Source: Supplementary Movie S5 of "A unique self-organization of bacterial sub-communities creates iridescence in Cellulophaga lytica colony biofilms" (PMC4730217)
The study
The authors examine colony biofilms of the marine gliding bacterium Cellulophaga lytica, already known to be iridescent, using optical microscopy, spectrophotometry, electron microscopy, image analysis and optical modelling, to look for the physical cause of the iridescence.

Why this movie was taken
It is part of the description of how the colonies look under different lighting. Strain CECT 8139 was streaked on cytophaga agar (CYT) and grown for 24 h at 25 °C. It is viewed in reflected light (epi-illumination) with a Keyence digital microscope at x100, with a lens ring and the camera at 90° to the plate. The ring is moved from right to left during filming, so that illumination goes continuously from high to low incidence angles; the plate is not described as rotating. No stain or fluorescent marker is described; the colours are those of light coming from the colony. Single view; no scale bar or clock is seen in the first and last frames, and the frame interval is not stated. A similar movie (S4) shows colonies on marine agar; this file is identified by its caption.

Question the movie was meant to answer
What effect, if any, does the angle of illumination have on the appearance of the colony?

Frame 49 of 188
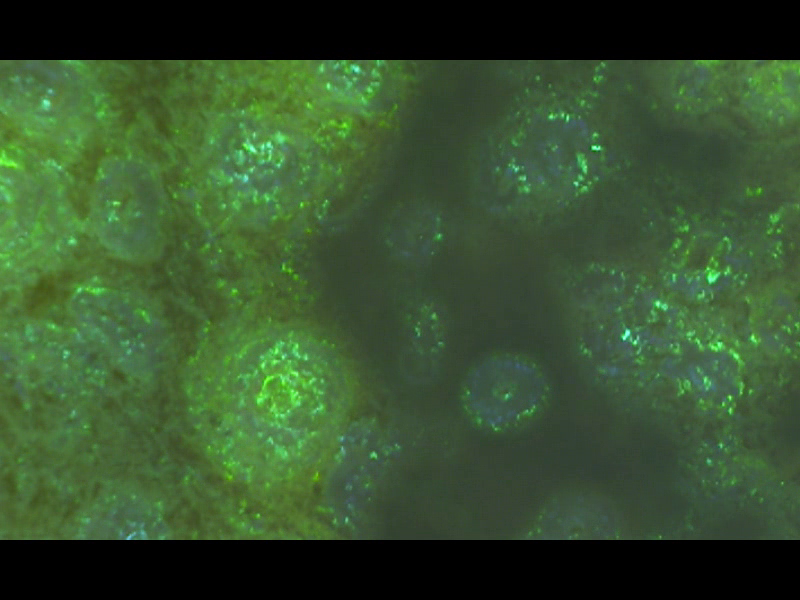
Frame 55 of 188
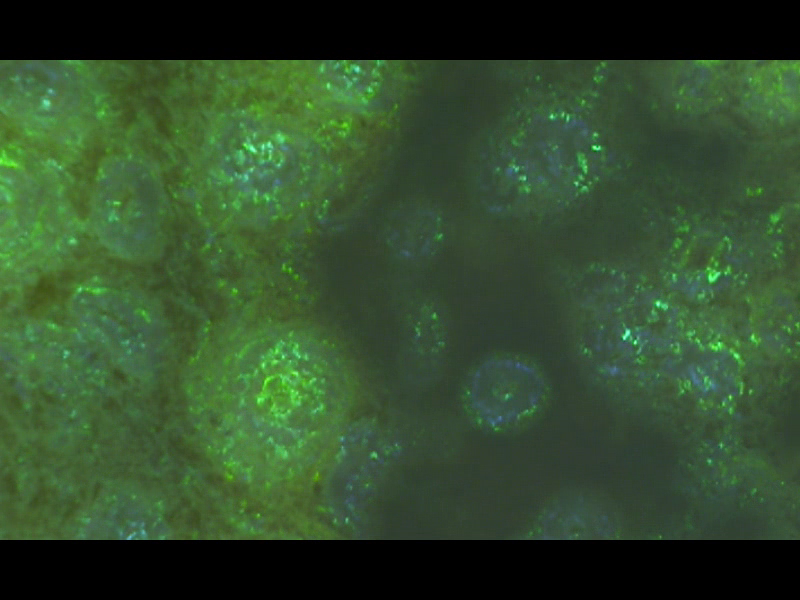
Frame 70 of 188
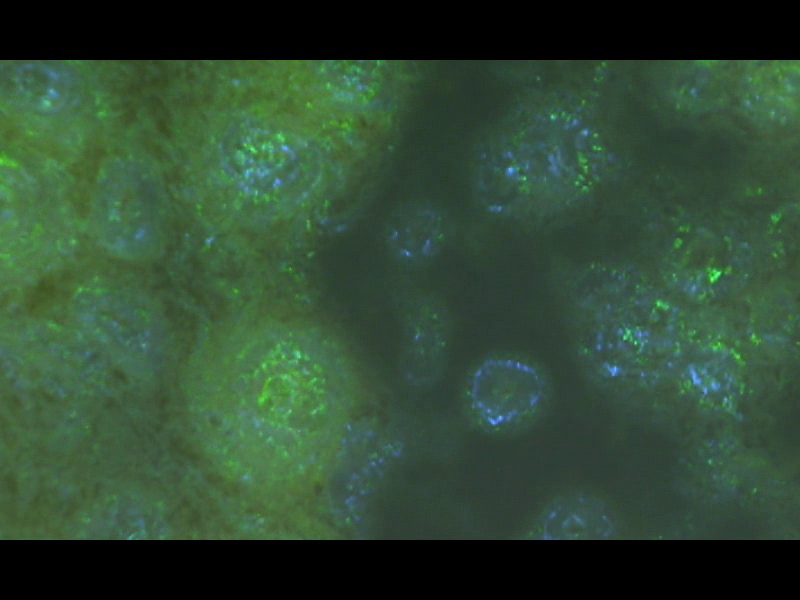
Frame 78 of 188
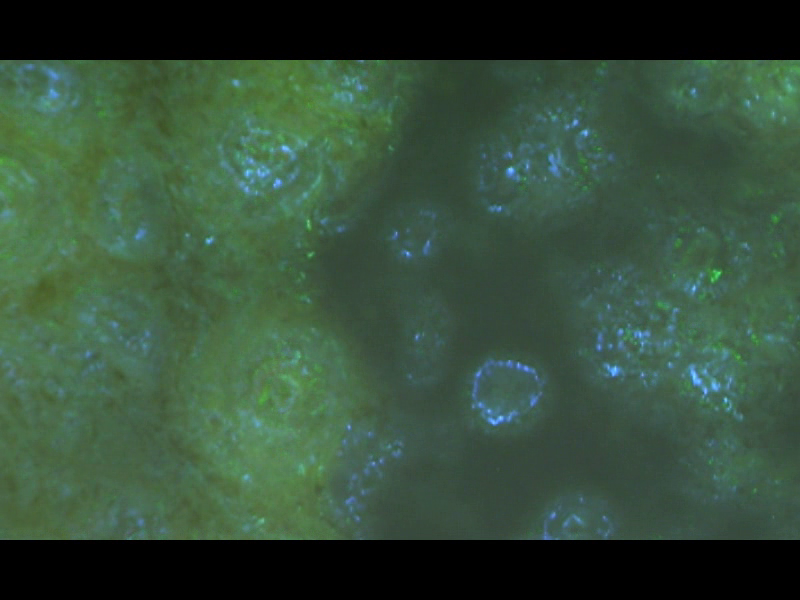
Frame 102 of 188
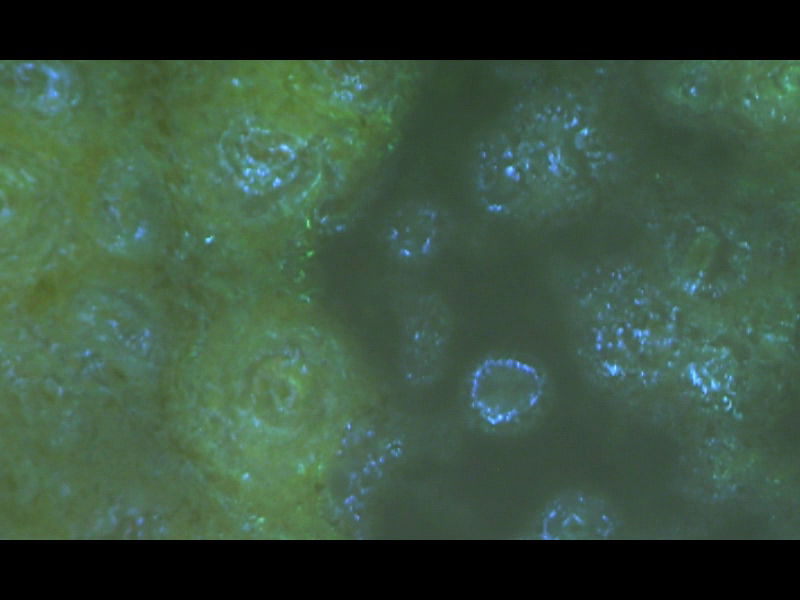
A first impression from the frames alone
A closed short-wavelength contour inside the original rim, lit on all sides. Seen: at the start bright mid-wavelength patches sit on the outer rim. From about frame 54 a short-wavelength arc forms further inward, and by frame 78 it is nearly closed, with a less circular, flat-sided outline than the rim. Inference: opposite sides of a dome tilt in opposite directions, so strictly one-sided lighting should favour a crescent. A nearly complete contour suggests lighting from many azimuths, in-plane orientation that follows the mound's circumference, or domains with many in-plane orientations at a particular height or slope. Circumferential alignment of cells at a terrace edge would be a real organisational feature of the colony.

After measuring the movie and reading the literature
Blue ring inside one bacterial mound's green rim
As the lamp angle is lowered, one of nine bacterial mounds measured swaps a green outer rim for a nearly closed blue ring further in; light arriving from many directions on a rounded mound would be enough to explain it, and the authors had already printed and mapped this same ring without discussing it.

Cellulophaga lytica packs its rod-shaped cells into small crystal-like patches. Each patch sends a colour to the viewer only when lamp, viewer and patch tilt match. The finding is that, on one isolated mound, lowering the lamp replaces a green rim with a nearly closed blue contour further in.

The contour is real, but it is one mound of nine measured. The green rim has radius 38 px and the blue contour 29.6 px; blue lies inside green in all eight octants, by a median 8.5 px, about 30 µm. It is lit at 93% of azimuths, and in the final frames it scores 0.95 in a whole-field ring search whose next best place scores 0.75. The ring does not travel: blue brightens at fixed radius, half-way by frames 60-69, while green fades. Both are visible together in frames 54-70, so drift cannot create the gap, although registration across the colour switch failed. The claim of a less circular outline does not hold: relative scatter is 9.9% against 8.8%. Nor is the inward shift general: glint peaks move in for four mounds, out for three and stay for two.

The cause is not tested here. The first reader listed three options. Many-azimuth lighting is the plainest: the accessory is called a lens ring; directional bias of glints falls in seven of nine mounds, from 0.37 to 0.06 in this one; and in Movie S4 both opposite colony margins gain red at the low setting. If the mound is a dome, places of suitable tilt form a ring, and the mixed domains already described would fill it. Against this, bias rises in two of nine mounds, most mounds show no closed ring, and specular crescents in Fig. 2a are one-sided. Alignment of cells around the circumference stays possible: Dataset S5 shows abrupt orientation changes, but no section is placed on a mound and the movie does not resolve cell direction.

The source already holds the picture. Dataset S2, Panel B, column a is this same field at three lamp settings, with the ring printed and standing out in its colour and luminance maps; column b shows ring-like mounds in another field. The legend mentions only islet-like regions and more visible blue. What is added here is measurement.

This is a true but probably ordinary effect of lamp angle on an iridescent mound. A height map with one-sided light and plate rotation would decide whether a structural shoulder lies beneath it.

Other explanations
1. Cells or lattice specially arranged at a shoulder, for instance cells running round the circumference (about 15% as a needed cause). For: narrow closed band at fixed radius, unlike the scattered speckle of most other mounds; TEM shows sharp orientation changes, and sections at the film surface with cells lying along it over a cross-cut layer (Dataset S5); E. coli aligns tangentially at microcolony edges. Against: not needed under many-azimuth light; cell direction is not resolved; no TEM is registered to a mound. Not excluded.
2. A ring zone with smaller cell spacing, intrinsically bluer (about 8%; could combine with slope). For: one hue around the ring. Against: other structures in the field turn blue in the same transition; CYT spacing is similar in the three TEM images tabulated, 0.311-0.322 µm, though none is located on a mound.
3. Specular reflection or refraction at a wet shoulder (about 5%). Against: beaded blue contour, whereas specular features in the figures are white arcs. Not tested with polarised light.
4. Drift, refocus, compression or growth (about 2%). Against: both rings coexist in frames 54-70 and positions stay fixed; registration across the switch failed.

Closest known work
Nearest: PMC4730217 (source, opened). Same field, same ring, printed and mapped in Dataset S2; polycrystalline domain model. Left as new: only the measurements (radii, closure, cross-fade timing, counts) and the remark that the ring is closed.
PMC7276552 (opened by passages): Flavobacterium IR1; hexagonally packed domains with all in-plane rotations at large scale, plus tilted domains; colour depends on illumination angle. Same physics, no mound ring.
PMC10425352 (opened by passages): C. lytica whole-biofilm concentric colour bands, attributed to cell-morphology changes in the local environment; not a lamp-selected ring in a 0.2-0.3 mm mound.
PMC3531331 (opened by passages): Cellulophaga angle-dependent spectra and gliding; no mound ring in passages read.
PMC6180060 (opened by passages): tangential alignment of E. coli at microcolony edges; supports only the plausibility of rival 1.

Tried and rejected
Radii from the mis-centred first analysis discarded and remeasured. Inward migration: rejected, cross-fade. 'Less circular': not supported. Generality of a closed blue ring: rejected, 1 of 9 mounds. Generality of the inward shift: mixed, glint peaks 4 in, 3 out, 2 unchanged against 9 of 9 inward by weighted signal, three of them trivially. The ring detector also gives high scores on initial frames in other speckled mounds (0.85), and 0.92 in green on the zoned mound, so only the blue target score stands clear. One field-wide lamp direction at the start: not supported, bias directions differ among mounds. Registration across the colour switch: failed. Plate-rotation colour gradients in S3: inconclusive, plate and lamp azimuth are mixed. Two searches on colony rings and curved photonic surfaces found nothing closer.

